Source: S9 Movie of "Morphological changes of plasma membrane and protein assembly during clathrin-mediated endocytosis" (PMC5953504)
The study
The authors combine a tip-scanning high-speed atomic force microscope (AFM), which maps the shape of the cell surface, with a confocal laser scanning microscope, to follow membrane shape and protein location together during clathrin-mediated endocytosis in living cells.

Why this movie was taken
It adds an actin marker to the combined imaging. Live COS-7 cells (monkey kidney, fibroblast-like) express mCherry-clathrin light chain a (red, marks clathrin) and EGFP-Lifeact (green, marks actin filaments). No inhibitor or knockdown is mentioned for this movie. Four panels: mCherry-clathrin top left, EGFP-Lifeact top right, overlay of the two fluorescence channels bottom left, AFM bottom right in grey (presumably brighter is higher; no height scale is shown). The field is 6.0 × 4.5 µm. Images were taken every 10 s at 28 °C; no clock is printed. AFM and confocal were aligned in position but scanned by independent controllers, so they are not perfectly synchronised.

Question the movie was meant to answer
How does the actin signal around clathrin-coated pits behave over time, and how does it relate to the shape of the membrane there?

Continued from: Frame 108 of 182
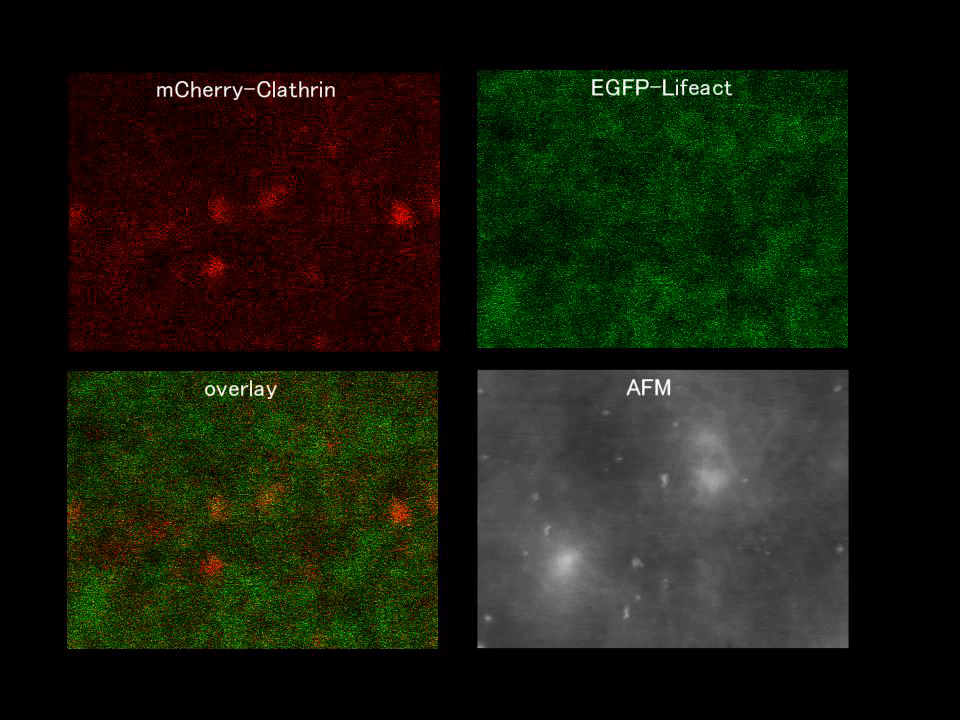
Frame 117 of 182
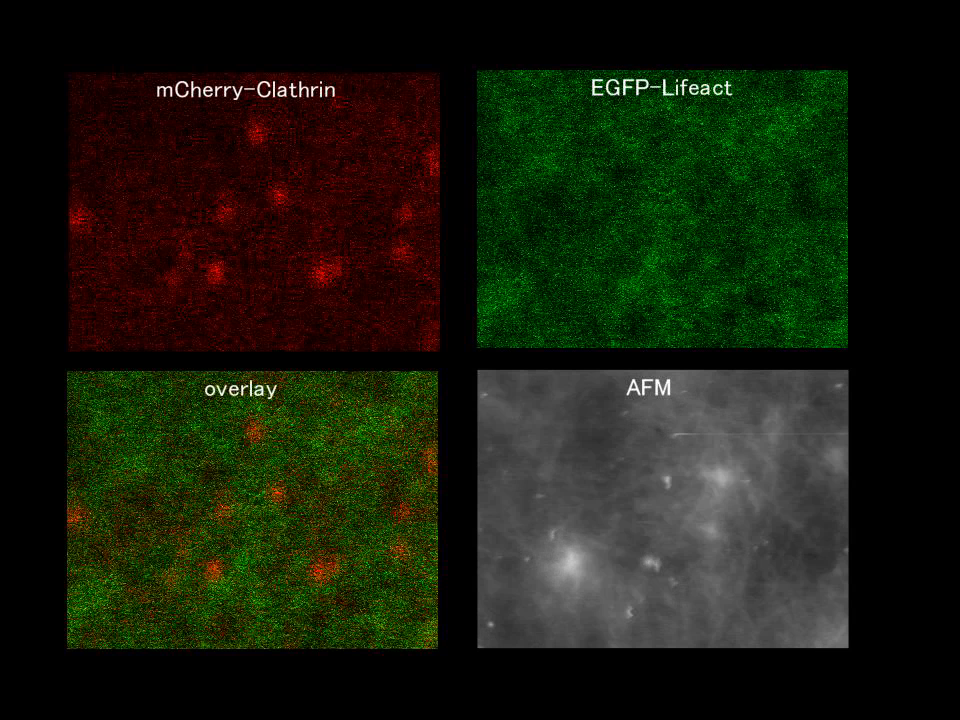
A new pit forms near the upper edge while actin stays mostly diffuse. Clathrin gathers there from about 30–40 s, and a shallow opening lies beside it by about 50 s and remains to the end, so bending follows coat assembly within roughly 10 s. Lifeact at this coat is no brighter than its surroundings, so early bending goes ahead without a visible actin focus.

Below right of centre, the weak spot about 0.5 µm from the recently lost coat grows over about 90 s into one of the brighter coats. It has no clear opening and may still be shallow. The bright coat toward the right loses most of its clathrin within 10–20 s without a traceable closure, which could be uncoating or a carrier leaving focus.

The upper bulge stops advancing: its two lobes merge by about 30 s, then it flattens and a smaller rise separates below it. With no matching coat or Lifeact focus, a deforming organelle beneath the cortex remains plausible. Fine ridges emerge toward the right by the end, perhaps cortical filaments under the membrane, though Lifeact does not resolve them and altered tip contact could contribute. The small fold below centre enlarges slightly at the end, with only diffuse Lifeact nearby.

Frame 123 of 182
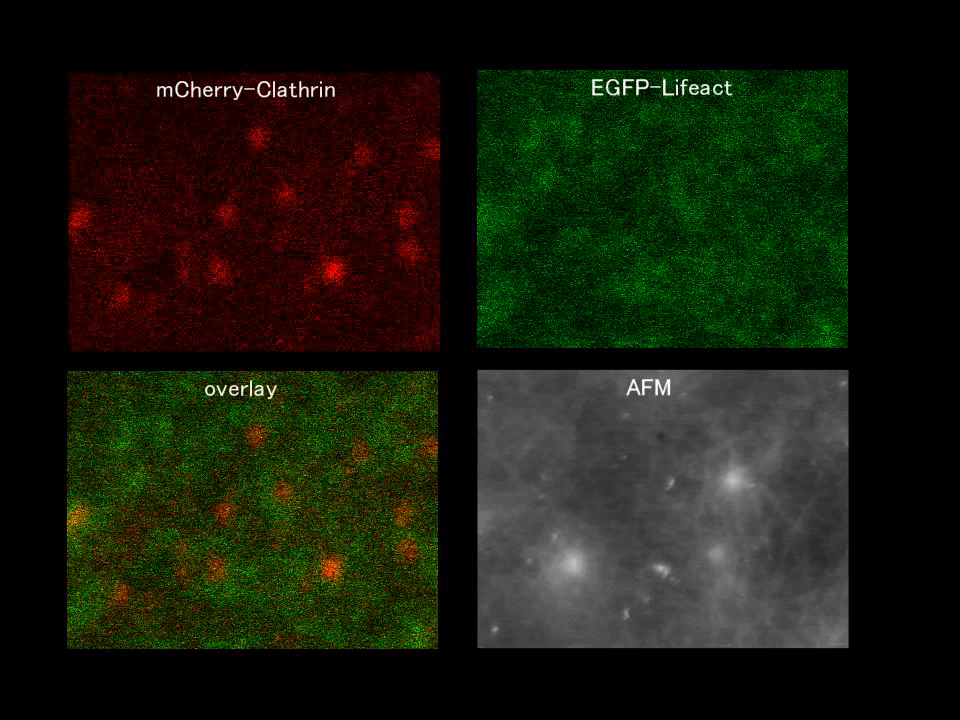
The pit near the upper edge stays open and slowly deepens or widens beneath a bright coat. Its opening, already present at the start, is a little more distinct by the end. Lifeact shows no focus there, so any actin needed at this stage is below what the cortical signal lets us see.

Below right of centre, the broad, elongated clathrin condenses within the last 20 s into a bright, compact spot, as if scattered or neighbouring assemblies had merged. New clathrin appears at the lower left after about 20–30 s and strengthens, while a weaker patch right of the upper-edge pit flickers. None of these has a clear opening. Lifeact overlaps the left-edge coat more in the final 10–20 s, but without a closure to tie it to.

The fine ridges on the right persist through successive scans, some seeming to radiate from the upper bulge. This makes a tip-contact artefact less likely and favours submembrane filaments, though Lifeact does not resolve them.

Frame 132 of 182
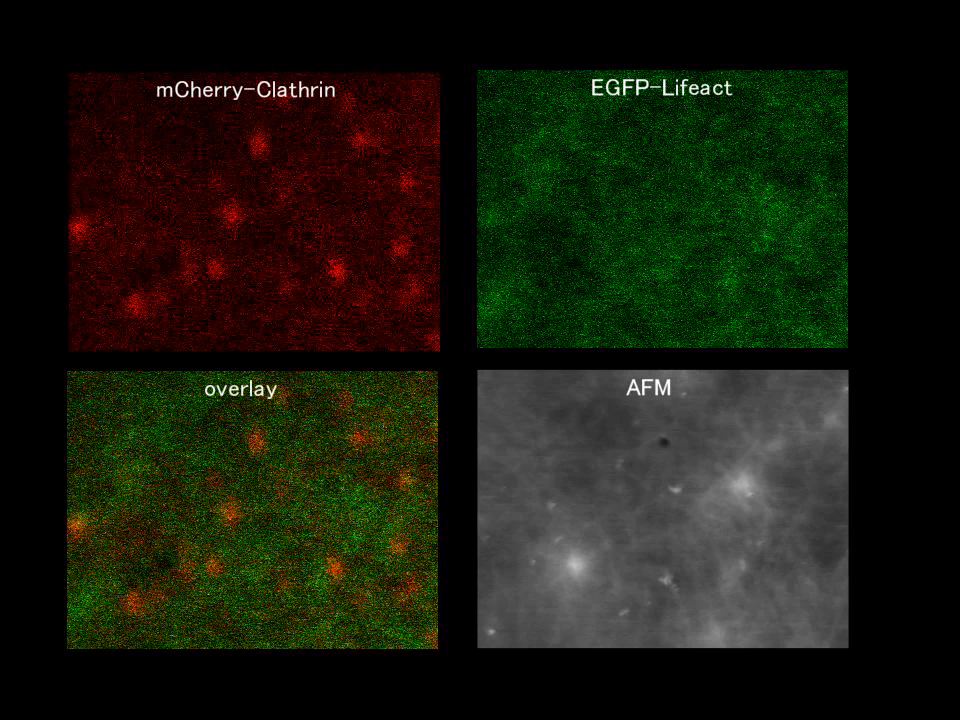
Two sites invaginate here at different speeds. The upper-edge pit deepens or widens: its opening grows steadily more distinct over the 90 s while its coat stays bright, with no Lifeact focus. The coat below right of centre behaves differently. A shallow depression lies beside it from about 20 s, and its clathrin broadens at about 60 s, as if a second assembly sat against it. A sharp opening then shows for only about 20 s, gains a small bump on one side, and in the last frame is replaced by a small swelling while clathrin remains. That is rapid closure, and uncoating would be the next step. Lifeact rises broadly to the right of centre around then, too diffusely to assign to this pit.

The central coat brightens for about 20 s and is largely gone 20–30 s later without an opening, perhaps abortive or internal.

The smaller rise below the upper bulge flattens, while another enters at the lower edge. Neither matches a coat or Lifeact focus, leaving submembrane organelles plausible.

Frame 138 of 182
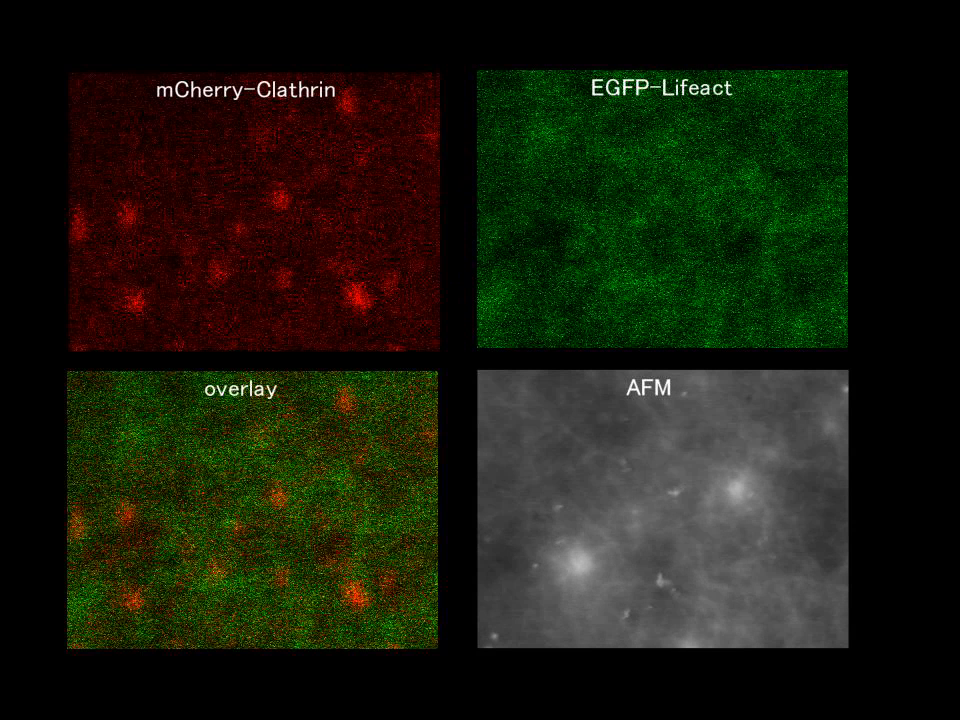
The upper-edge pit now closes, with the sharpest actin arrival at a coat so far. Its opening and coat persist for about 30 s. Within the next 10 s the opening gives way to a small swelling, and a compact Lifeact focus appears at the matching position while clathrin is still bright. The focus weakens and the swelling shrinks in the next two scans as clathrin drops away, and little of either remains by the end. This fits a brief actin burst pushing membrane over a closing pit, followed by uptake and uncoating. A burst this brief could easily be missed or blurred at other pits.

Left of centre, a coat that showed no opening gains a low swelling and a Lifeact rise together in the last 10–20 s, just as its clathrin collapses. The same late step may be happening there at a pit too small or already too closed to show an opening.

Below right of centre, the coat whose opening had vanished loses most of its clathrin within about 10 s, supporting uncoating, although the bright coat then growing about 0.6 µm away could include displaced clathrin. A new coat gathers at the centre. The lower-edge bulge subsides without matching clathrin or Lifeact.

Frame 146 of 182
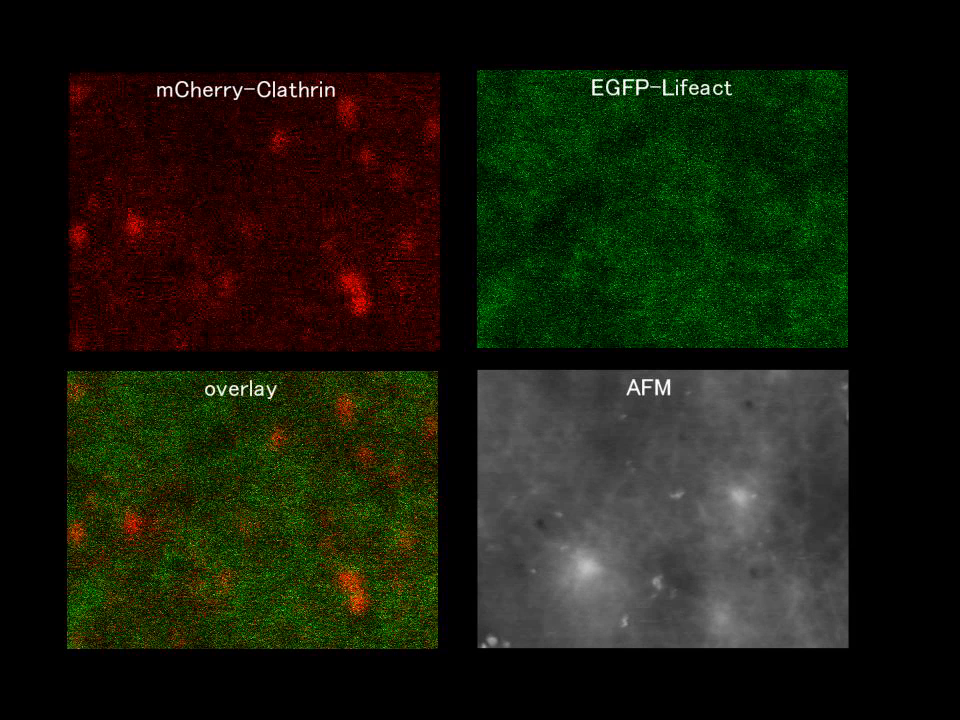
Four coated sites invaginate here, and each has clathrin before a distinct opening. The coat left of the left bulge and the one near the upper right edge were already bright at the start; shallow openings are discernible beside them within about 10 s and become distinct by 30–40 s. The large coat below right of centre stretches over the first 30 s; a broad shallow depression from about 40 s sharpens into an opening by the end. A second assembly probably formed against the first, with only part of the pair open. Near the upper edge, clathrin gathers from about 30 s and a small opening follows at about 50–60 s. None carries a compact Lifeact focus, consistent with actin being more important at closure than during early bending.

The central coat disappears within about 20 s after 50 s. Lifeact strengthens broadly beside it just before, but the small protrusion there predates that rise and outlasts the coat, so I cannot call this an actin-driven closure. The lower-left coat vanishes at about the same time without a traceable opening. A new bulge rises near the lower edge without a matching coat or Lifeact focus.

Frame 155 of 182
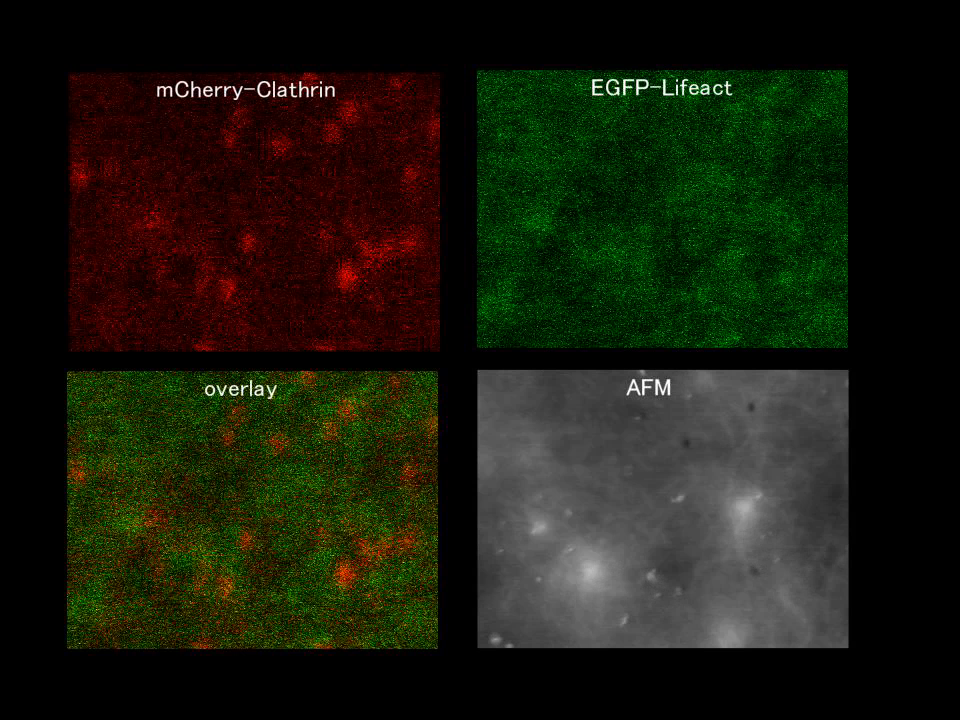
The pit left of the left bulge closes, another good match between local actin and closure. Its opening stays distinct for about 60 s beside a bright coat. Membrane rises on one side of it for the last 10–20 s of that time, then a swelling replaces the opening while clathrin is still strong. Lifeact brightens locally in that scan and is stronger in the next two, while the coat falls to a remnant within 10 s. This fits actin lifting membrane over a closing pit before uncoating, and here the actin rise outlasts the coat.

Below right of centre, the double coat loses its lower lobe within about 40 s, but the opening beside the upper lobe persists and sharpens throughout, and the remaining clathrin re-brightens. One pit therefore keeps growing while its neighbour disassembles or leaves.

The upper-edge opening from the last interval deepens, the upper-right pit stays open and coated, and another small opening appears near the upper edge at about 50–70 s beside a faint clathrin streak. None has a Lifeact focus. Clathrin gathering to the right forms a streak without openings, possibly carriers.

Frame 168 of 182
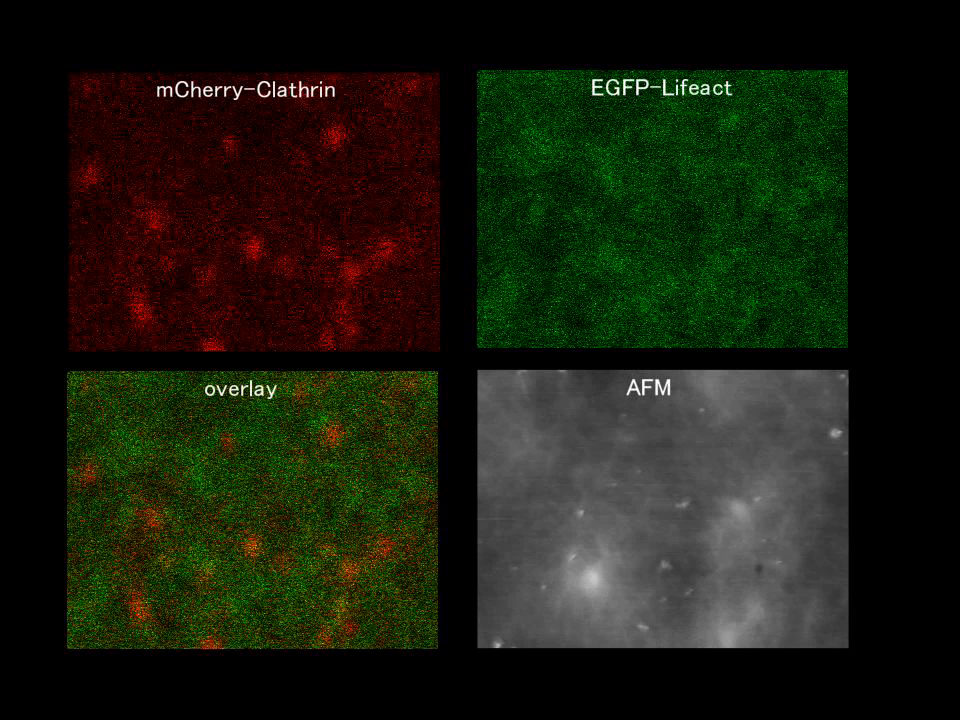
Three pits finish here, each beneath a small swelling. The upper-right pit loses its opening by about 40 s and its clathrin by 60 s, although a neighbouring coat persists. A small upper-edge pit left of centre closes at about 60 s, and its clathrin is gone 20 s later. The other upper-edge pit gains a bump on one side of its opening, closes at about 80 s, and loses its coat by about 110 s. Lifeact rises a little at each of these sites around closure, but broadly and without a compact focus, so an actin contribution is possible and not resolved.

Below right of centre, the pit stays open and becomes deeper or wider although much of its clathrin is gone after about 60 s. The large signal probably included a second assembly, so its loss need not mean this pit is uncoating.

The swelling left of the left bulge flattens within 40–50 s, fitting a transient push at closure. Clathrin returns about 0.4 µm away from about 90 s, which may be a hotspot or a chance neighbour. A lower-left coat also assembles late, without an opening. The right bulge subsides without matching clathrin or Lifeact.

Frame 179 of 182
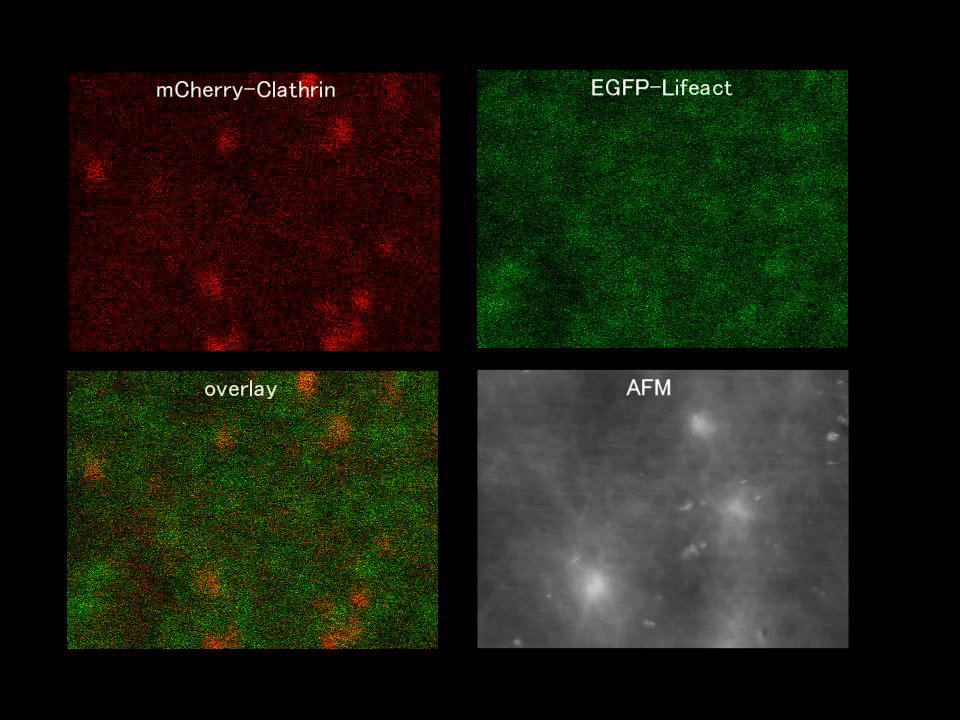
The long-lived pit below right of centre finally closes. Its opening is still distinct at about 50 s; by 60 s it has narrowed with a bump at one edge, and by 70 s a small swelling has replaced it. A small Lifeact focus appears beside the coat in that scan, while clathrin is still present, and the clathrin is then lost within about 20 s. The same late steps as at quicker pits are seen here, though the actin focus is small. The coat's persistence to closure supports the earlier suspicion that the larger loss of clathrin came from a neighbouring assembly.

Near the lower edge at the right, a coat that brightened first gains a small opening by about 50 s. The small protrusion left of centre flattens after about 90 s as the coat beside it fades, but it lasted far longer than the swellings at closures, so it is probably not a closed pit. The central and lower-left coats disappear within 20 s without traceable openings, while the coat to the left below centre stays bright, perhaps still shallow.

The protrusion below centre spreads without a distinct Lifeact focus. A new bulge moves inward from the upper edge, with neither Lifeact nor clathrin clearly matching it, again favouring a submembrane organelle over endocytosis.

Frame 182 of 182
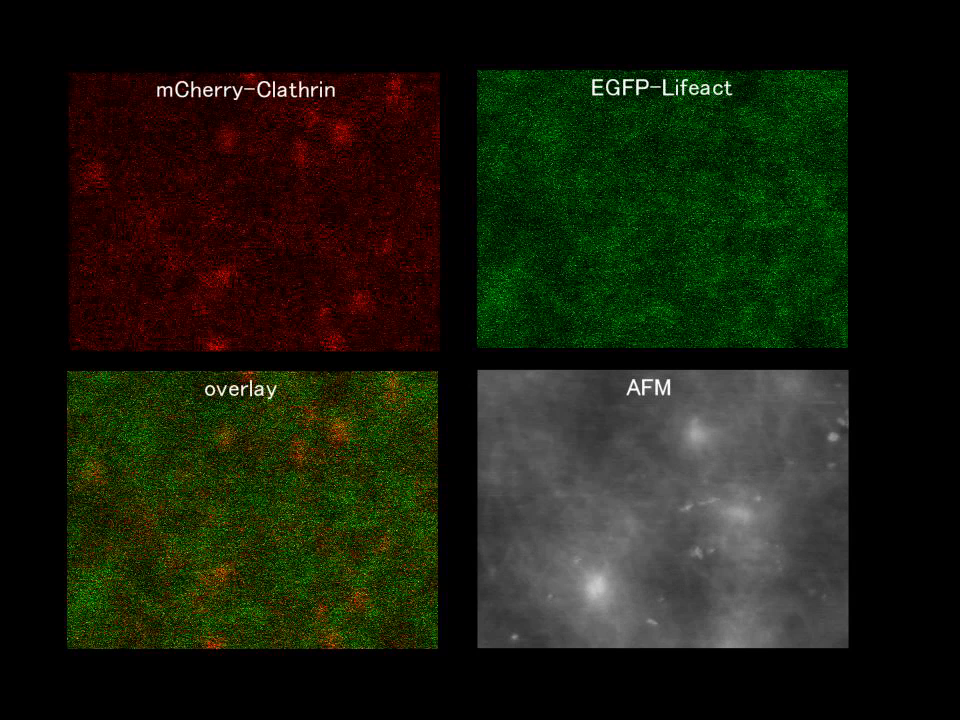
In these last 30 s clathrin keeps turning over, and one lower-right pit probably closes. Its small opening near the lower edge is present at the start and 10 s later, with membrane rising on one side, and is gone by 20 s. The nearest clathrin is lost in the same step; a brighter spot that condenses about 0.3 µm away and then dims may be a neighbour. Lifeact shows no focus there.

The upper-edge coat near the bulge persists with little change, while a new spot gathers beside it, perhaps a fresh coat or displaced clathrin. The coat left below centre broadens without an opening. The upper bulge drifts only slightly further, with no actin match.

Across the movie, coats precede openings and fade after closure, and most closures raise a small swelling, often from one side. Lifeact is slightly low at open pits and rises on average in the first 20–30 s after closure. It forms an obvious focus at only a few sites and stays weak at many, which could reflect sparse sampling, diffuse cortical signal or genuine pit-to-pit variation. This supports a late push by actin without proving that it drives closure.

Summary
Clathrin coats assemble on the plasma membrane, help bend it into pits, and are shed after the vesicle is released. The AFM sees each pit as an opening, while Lifeact reports actin in the cortex beneath. Over about 30 minutes (0–1810 s) this small patch of COS-7 membrane kept turning over its coats. At sites with a clear onset, clathrin led a detectable opening by about 10–60 s, as at 390–450 s, 1330–1360 s and 1400–1430 s. Openings lasted from under a minute to about 5 minutes. They then vanished within 10–20 s, usually beneath a small swelling and often after membrane had risen on one side of the opening. Clathrin typically halved within 20 s of closure and was near background by 40 s. This fits closure, scission and uncoating, although scission itself was not visible. One upper-edge opening instead faded without a swelling and was back about 50 s later, so it may not have been taken up. Many other coats came and went without a visible opening.

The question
The movie gives a fairly clear average answer. At 21 followed closures, Lifeact at the coat was slightly below its surroundings while the pit was open, rose by about 1.5 standard deviations of the background variation in the first 20–30 s after closure, and fell back within about a minute. The rise peaked as clathrin was falling, so clathrin bleed-through cannot explain it. Random times at the same sites gave no such rise. Distinct foci were few: about 130–170 s (upper left), 800–820 s, 1350 s and 1520–1540 s, each with a large swelling. Elsewhere the rise was weak, as at 110, 250 and 730 s. Actin therefore comes late, with the swelling, and not during early bending. Coincidence does not show cause here, and raised cortex entering focus could add signal. In the study's companion Arp2/3-inhibitor movie (CK666), most vanishing openings lacked a swelling, and later AFM work in COS-7 cells found that bulges at closure need N-WASP and Arp2/3 (PMC10393992). Ten-second sampling, imperfect synchrony and cortical background limit single-pit timing. In human stem cells about 30% of events also complete without detectable actin assembly (PMC9217951).

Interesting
1. Closure is often lopsided. A bump rises on one side of the opening for one to three scans before it disappears (for example frames 23–25, 78–80 and 151–152). One-sided actin at coats is known from other cells (PMC9217951), and asymmetric closing is the main pattern in COS-7 (PMC10393992). Confidence in the shape change is good, but the Lifeact blur is too large to say which side the actin is on. Image Arp2/3 or N-WASP with faster AFM.

2. A raised fold below centre grew, lengthened, curled and contracted as Lifeact came and went (frames 42–50 and 81–108), without a matching pit. Local polymerisation probably remodels it. I am fairly confident of the association, less of the cause, because the ridge partly outlasted the Lifeact. Inhibit Arp2/3 or formins while recording with AFM.

3. Broad bulges drifted without matching clathrin or Lifeact: one moved about 1.5 µm and left the field (frames 83–88), another about 1 µm (frames 102–108). Organelles pressing from below are plausible, but confidence is low because cortical or pressure-driven deformation could look similar. Label endosomes, lysosomes and mitochondria, depolymerise microtubules, and vary tip force.

4. New pits sometimes formed at or within about 0.3 µm of recently vacated sites (lower left and centre, frames 1–18; below right of centre, frames 131–146). Hotspots are possible, with low to moderate confidence in so crowded a field. Compare recurrence with randomised positions.

